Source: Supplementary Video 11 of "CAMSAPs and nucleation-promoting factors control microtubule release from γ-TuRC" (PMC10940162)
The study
The authors rebuild microtubule nucleation from purified proteins on glass, without cells, and test how minus-end-binding CAMSAP proteins and other factors act on microtubules nucleated by γ-tubulin-containing complexes (complete or partial γ-tubulin ring complexes).

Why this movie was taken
It gives single examples of CAMSAP3 together with one of three added proteins: CDK5RAP2 (30 nM), CLASP2 (30 nM) or chTOG (200 nM). Frame labels show the CDK5RAP2 clip first and the chTOG clip last; CLASP2 is presumably between them. Yellow: GCP3-GFP, marking γ-tubulin complexes held on the glass by anti-GFP nanobody. Cyan: rhodamine-tubulin (microtubules) and the mCherry-tagged added protein, in one shared channel. Magenta: Alexa 647-labelled CAMSAP3 (5 nM). 25 µM tubulin, 80 mM KCl, 30 °C, TIRF microscopy. A white arrow marks a spot of interest. Each clip covers 10 min; frames are 20 s (CDK5RAP2), 3 s (CLASP2) and 10 s (chTOG) apart, with a printed clock in minutes. Scale bar 2 µm.

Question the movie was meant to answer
With each added protein, what happens over time to the signals and the microtubule at the arrowed spot?

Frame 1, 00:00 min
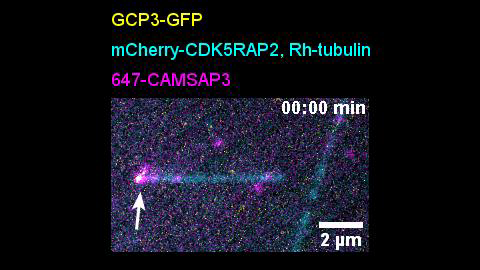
The γ-tubulin complexes here, held on the glass through GCP3-GFP, template microtubules from soluble tubulin: the minus end stays at the complex while the plus end grows away. A complete γ-tubulin ring caps that minus end. CAMSAP3 recognises minus ends and, in other work, binds stably to lattice newly grown from uncapped ones. CDK5RAP2 binds γ-tubulin complexes and has been reported to promote nucleation. The experiment asks whether CAMSAP3 can act on a minus end still attached to its template, perhaps releasing it, and how each partner protein alters this.

At the start of this clip the arrowed complex already carries a microtubule about 6–7 µm long, so nucleation came before the first frame. GCP3 and CAMSAP3 overlap with the shared tubulin/CDK5RAP2 signal at one end, which is therefore probably the minus end. CDK5RAP2 may be part of that bright spot, but the shared channel cannot prove it. CAMSAP3 is concentrated there and reaches a short way along the lattice, with weaker patches farther out; a small offshoot points away from the microtubule axis and is unexplained. A single frame cannot tell whether CAMSAP3 has just arrived or is long bound. If the minus end is freed and grows, CAMSAP3-coated lattice should extend beyond the fixed GCP3 spot.

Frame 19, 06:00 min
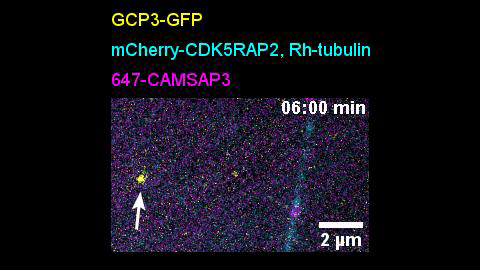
The γ-tubulin complex loses its whole microtubule in a single 20 s step, between 4:00 and 4:20, while GCP3 stays on the glass. Until then the complex holds its product firmly: the far end grows by about 3 µm in the first minute and then leaves the field, confirming it as the plus end. CAMSAP3 patches about 1.9, 5.9 and 8 µm from the template keep their positions through 4:00, so the lattice is neither sliding nor being pushed outward by minus-end growth, and no CAMSAP3-coated lattice extends behind GCP3.

Plus-end depolymerisation down to the complex is at least as likely as release. Clearing the visible 10 µm in 20 s needs about 30 µm/min, and in a companion CDK5RAP2 movie of the study, without CAMSAP3, a microtubule shrinks back to its complex faster than that. Faint CAMSAP3 also remains at GCP3 at 4:20, when the lattice is already gone, and disappears by 4:40. That suggests a CAMSAP3-held stub; a microtubule floating off intact should have carried its CAMSAP3 away. Release cannot be excluded at this frame rate.

Another microtubule, which crosses farther out, shrinks from view early and regrows by 3:40. A second filament with CAMSAP3 at its end enters beside it from the edge of the field by 5:00; nothing identifies it as the lost one. The bare complex has not renucleated by 6:00.

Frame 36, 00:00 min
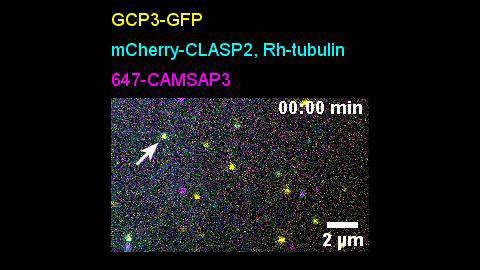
The bare γ-tubulin complex stays inactive for the rest of the CDK5RAP2 clip: GCP3 remains on the glass to 10:00, but no new microtubule or CAMSAP3 signal appears there. A template can thus survive losing its product, though survival of GCP3 does not show that the ring is intact or able to nucleate again. The crossing microtubule and its CAMSAP3 patch, still in place at 7:20, are gone at 7:40. Detachment from the surface layer or fast depolymerisation could explain so sudden a loss.

The CLASP2 experiment now begins. The arrowed complex carries compact shared-channel signal but no resolvable microtubule and no clear CAMSAP3. That signal could be CLASP2 bound to the complex, a very short tubulin stub, or the base of a microtubule that points away from the glass and out of the TIRF layer. CLASP2 is known from other work to suppress catastrophe (PMC6035287), so it could help a nascent microtubule outlast its fragile first stage. Several other complexes show little shared signal, so this association is not uniform.

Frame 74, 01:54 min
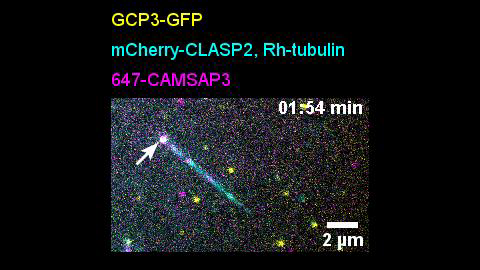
The arrowed γ-tubulin complex gains CAMSAP3 by 0:06, before any microtubule can be seen; GCP3 and shared signal brighten there over the same seconds, so part of the rise could be the assembly settling closer to the glass. Between 0:21 and 0:24 a filament about 3 µm long appears at the complex in one 3 s step. The free end then advances at roughly 3 µm/min, passing 4 µm at 0:39 and reaching about 7.4 µm at 1:54, so it is the plus end. At that rate 3 µm could not have grown in 3 s. The microtubule probably already existed, projecting into solution beyond the TIRF layer, and swung down; capture of a preformed filament is less likely but not excluded.

CAMSAP3 stays concentrated at the minus end, overlapping GCP3 and shared signal that may include CLASP2. Within seconds of the landing CAMSAP3 also marks the lattice about 0.9 and 2.2 µm away. These patches keep their distance, and no lattice appears behind the complex, so minus-end growth is not evident. CAMSAP3 thus occupies an end still held at its template, and its arrival does not immediately cause release.

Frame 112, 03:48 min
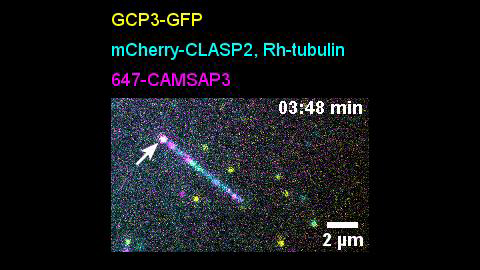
The microtubule suddenly loses its outer half and then regrows, while its minus end stays on the γ-tubulin complex. Growth continues to about 8.5 µm at 2:48. At 2:51 only about 4.5 µm remains, so at least 4 µm went within one 3 s step. Catastrophe and rescue could do this only if shrinkage reached about 80 µm/min; a companion CDK5RAP2 movie shows one microtubule shrinking comparably fast, so it is possible, but a break in the lattice with the outer piece floating away fits as well. The remaining end hesitates near 4.5 µm for about 20 s, then lengthens at about 2.6 µm/min to 6.5 µm at 3:48, close to ordinary growth, which argues against the tip having merely swung out of the TIRF layer.

Either way, an end that has probably lost its GTP-tubulin cap recovers instead of shrinking to the template. In other work, with 30 nM CLASP2, about half of laser-severed plus ends regrew promptly, whereas most without it depolymerised to the seed (PMC7280784). CLASP2 probably helped here, although the shared channel cannot show it at the turning point. The CAMSAP3 patch 2.2 µm from the complex keeps its distance. CAMSAP3 and GCP3 still coincide at the minus end, so this template has held its product for over three minutes, with no minus-end growth evident.

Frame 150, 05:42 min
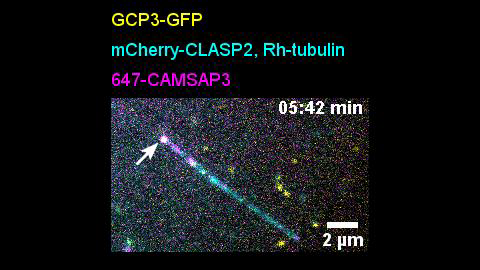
The γ-tubulin complex keeps its microtubule while the recovered plus end continues to grow, from about 6.6 µm at 3:48 to 10.9 µm at 5:42. Growth slows on the way, from roughly 3 µm/min up to 4:45 to about 1.5 µm/min afterwards, with little gain between 4:45 and 5:03. Plus ends often vary like this, and no second loss of lattice is evident. CLASP2 may be holding catastrophe off, but no distinct CLASP2 accumulation can be resolved at the tip.

CAMSAP3 stays bound where GCP3 sits, and no lattice extends behind it. The CAMSAP3 patches about 0.9 and 2.2 µm along vary in brightness but hold their places, so minus-end growth is still not evident. CAMSAP3 at the growing tip at 4:06 has gone by 4:27, suggesting only transient binding there, unlike its persistence at the minus end. Stronger shared signal on the older lattice could be CLASP2, or the outer part may lie farther from the glass.

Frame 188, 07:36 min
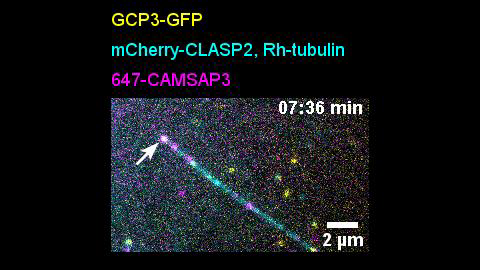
The γ-tubulin complex holds its microtubule for a further two minutes while the plus end keeps elongating, reaching about 11.5 µm at 6:00 and leaving the field soon after 6:21. Growth rate and any catastrophe beyond that point cannot be followed, but any shrinkage has not reached the visible 12 µm.

CAMSAP3 at about 10.7 µm from the complex is passed by the plus end soon after 5:30 and then stays at that distance. Closer in, the CAMSAP3 patch at 2.2 µm dims around 6:10 but recovers at the same place, where it has been since the microtubule first landed. If these patches are on the lattice rather than the glass, the microtubule is not being pushed outward. With no lattice behind GCP3, the minus end is probably still held and not growing.

Other CAMSAP3 on the lattice is mobile: signal appears near 4.5 µm at about 6:30, is near 6 µm by 7:05, and is also near 7 µm by 7:36, while the patch at 0.9 µm fades. Diffusion along the lattice or repeated binding would explain this, so some CAMSAP3 is held tightly and some loosely. CAMSAP3 at the minus end persists throughout, consistent with strong retention or fast replenishment there. CLASP2's contribution remains unresolved in the shared channel.

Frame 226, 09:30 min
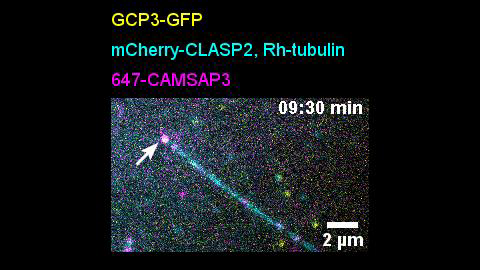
The γ-tubulin complex still holds its microtubule at 9:30, nearly the whole clip, with CAMSAP3 at the minus end throughout and no lattice extending behind GCP3. CAMSAP3 occupancy and template attachment can therefore coexist for about nine minutes. A single example cannot show that CLASP2 prevents release. The plus end stays beyond the field, so any catastrophe there has not brought shrinkage into view.

The shared CLASP2/tubulin signal has bright spots about 2.6 and 4.5 µm from the complex that keep their distance for two minutes. If they belong to the lattice, they argue against appreciable minus-end growth; spots stuck to the glass would not report this. The outer one lies where the shortened microtubule began to regrow, so it may mark retained CLASP2 at the join between old and new lattice, although denser tubulin labelling is equally possible.

CAMSAP3 on the lattice turns over more than at the end. The long-lived patch at 2.2 µm is lost at about 7:50 and does not return, the one at 0.9 µm comes back after about 8:20, and a bright patch near 6 µm persists to about 8:30 before drifting inward and fading. Loss on this scale alongside constant minus-end signal again points to stronger retention or faster replenishment at the end.

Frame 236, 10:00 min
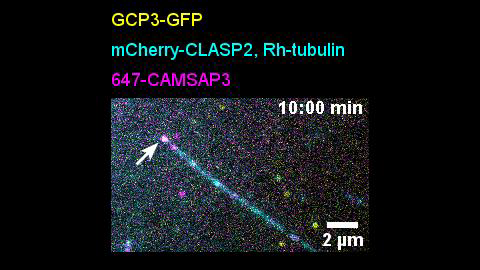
The γ-tubulin complex is still holding its microtubule when the CLASP2 clip ends at 10:00. CAMSAP3 remains on the minus end alongside GCP3, and no lattice extends behind the complex. The final half-minute brings no release, minus-end outgrowth or visible plus-end shrinkage, so this CAMSAP3-occupied end stayed on its template throughout the roughly 9.5 min we could follow. CLASP2 need not be the reason: a companion movie of the study with CAMSAP3 and no added partner also shows a microtubule staying on its complex for over eight minutes after CAMSAP3 binds.

The CAMSAP3 patches about 0.9 and 10.7 µm from the complex and the shared-channel spots near 2.6 and 4.5 µm stay put, again giving no sign of minus-end growth. However, CAMSAP3 also stays at one place off the microtubule, probably stuck to the glass, so a stationary patch is weak evidence of fixed lattice. A weak GCP3 signal overlies the lattice near 4 µm; another complex bound there and bleed-through from the bright shared spot cannot be told apart.

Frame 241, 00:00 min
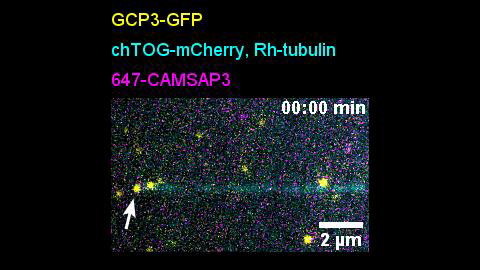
The chTOG experiment begins with a γ-tubulin complex that probably already holds a long microtubule, with no clear CAMSAP3 on it. A faint filament runs from beside the arrowed GCP3 spot for about 10.5 µm and out of the field, so nucleation came earlier and the far end, presumably the plus end, cannot be followed. A second GCP3 spot sits only about 0.65 µm along the same line, and the lattice between the two is barely resolved, so either complex could be the template.

chTOG belongs to the XMAP215 family, known from other work to deliver tubulin to plus ends, speed their growth and assist γ-tubulin-templated nucleation. Here the shared channel shows no distinct chTOG focus at the complex.

Unlike the CDK5RAP2 clip, this one may start before CAMSAP3 reaches the minus end, so its arrival could be timed. Lattice growing back past the arrowed GCP3, away from the existing microtubule, would indicate a freed minus end.

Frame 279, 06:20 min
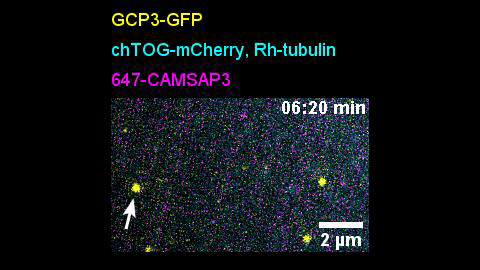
The γ-tubulin complex loses its microtubule by shrinkage that reaches the field at about 2:10, after CAMSAP3 has arrived at the minus end. CAMSAP3 appears there at 0:20, levels off by about 0:40 and stays similar to 2:10, at or just beside the arrowed GCP3. This makes that complex, rather than its neighbour, the likelier template. No lattice grows back past it, so the minus end shows no sign of having been freed.

The microtubule still runs out of the field at 2:00. At 2:10 it ends about 5.7 µm from the complex, with the remaining lattice as bright as before and CAMSAP3 still in place; at 2:20 lattice and CAMSAP3 are both gone while GCP3 stays on the glass. Loss from the plus end inward, at least about 30 µm/min in each of two successive intervals, is what catastrophe and depolymerisation down to the template would produce. A break followed by release of the remainder is possible but needs two events. If depolymerisation is right, CAMSAP3 left because its microtubule disappeared, not because it detached the end.

The complex shows no new microtubule up to 6:20, despite chTOG in solution. The neighbouring GCP3 spot fades gradually, probably by bleaching or dissociation.

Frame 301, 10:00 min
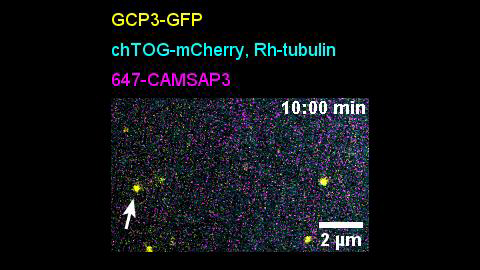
The γ-tubulin complex stays without a microtubule to the end of the chTOG clip. GCP3 remains at the arrowed site without clear dimming, but no filament or clear CAMSAP3 signal returns in the more than seven minutes after the loss. CAMSAP3's absence fits its need for a microtubule minus end rather than the bare template. chTOG is known to assist nucleation, yet it did not visibly restart this complex; the ring may be damaged, or renucleation may simply be rare.

A weak GCP3 signal about 1.1 µm from the arrowed complex persists on and off, as it has since the clip began, so it is another dim complex without a visible microtubule. CAMSAP3 flickers beside another complex near 7:30 and 9:20, but with no filament there it could be nonspecific binding.

Across the three examples, CAMSAP3 occupies a minus end still on its template, and in none does lattice grow out behind the complex. With CLASP2 the microtubule stays to the end. With chTOG it is lost from the plus end inward, and with CDK5RAP2 in one step that shrinkage can explain. The three therefore fit CAMSAP3 binding without detachment at least as well as CAMSAP3-driven release, and they do not show that CLASP2 opposes release.

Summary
Γ-Tubulin complexes held on glass template microtubules, keeping the minus end while the plus end grows. CAMSAP3 recognises minus ends and, in other work, decorates lattice grown from uncapped ones. With CDK5RAP2, CAMSAP3 already sits at the template end of a microtubule at 0:00. The plus end grows out of the field, then the whole microtubule vanishes between 4:00 and 4:20; faint CAMSAP3 lingers at the complex for one more view and GCP3 remains. With CLASP2, CAMSAP3 is on the complex by 0:06 and a ready-made microtubule about 3 µm long lands there at 0:24. Its plus end grows at about 3 µm/min, loses 4 µm between 2:48 and 2:51, regrows and leaves the field after 6:21; the minus end keeps CAMSAP3 and its template to 10:00. With chTOG, a microtubule is present at 0:00, CAMSAP3 arrives at 0:20, and the lattice is lost from the plus end inward, shortened at 2:10 and gone with CAMSAP3 at 2:20. Neither bare complex visibly renucleates. No minus-end outgrowth is seen in any clip.

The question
In all three examples CAMSAP3 occupies a minus end that is still on its template, without visible minus-end growth. With CLASP2 the three signals stay together to 10:00 despite a large plus-end loss. With chTOG the microtubule probably depolymerises to the complex, since the plus-end side goes first (2:10) and the rest 10 s later. With CDK5RAP2 the loss is too fast to resolve; depolymerisation is at least as likely as release. Companion movies of the study support caution: where release is labelled with these partners, CAMSAP3-coated lattice grows out from the complex, and with CAMSAP3 alone a microtubule can also stay attached for over eight minutes. Retention therefore need not reflect CLASP2. The movie cannot establish frequencies or causation: there is one example per protein, and the partner shares tubulin's channel.

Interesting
First, with CLASP2, regrowth begins about 4.5 µm from the complex, where a stationary bright shared-channel spot is later seen (from about 5:15 to 10:00). The 4 µm loss took no more than 3 s, so it may be a break as easily as a catastrophe. In other work CLASP2 lets severed ends regrow promptly (PMC7280784), and retained CLASP2 at the join could be the spot. Confidence is low, because the spot was recognised only after regrowth. Faster imaging, separately coloured CLASP2 and many such events would test it.

Second, CAMSAP3 persists at the CLASP2-clip minus end throughout, while on the lattice one patch (2.2 µm) lasts over seven minutes and others move or come and go. This suggests a range of lattice affinities below that of the end. Confidence is moderate, because some patches may be on the glass. Single-molecule dwell times and photobleaching recovery would distinguish these.

Third, complexes that lost microtubules stay bare for more than five minutes (CDK5RAP2) and seven minutes (chTOG). In a companion CDK5RAP2 movie without CAMSAP3, at lower tubulin and salt, a complex carries a new microtubule within about a minute of losing one. The ring may be left damaged here, or nucleation may simply be rare. I am confident no filament is seen, but not why. Comparing renucleation with and without CAMSAP3 across many complexes, in matched buffer, would test this.

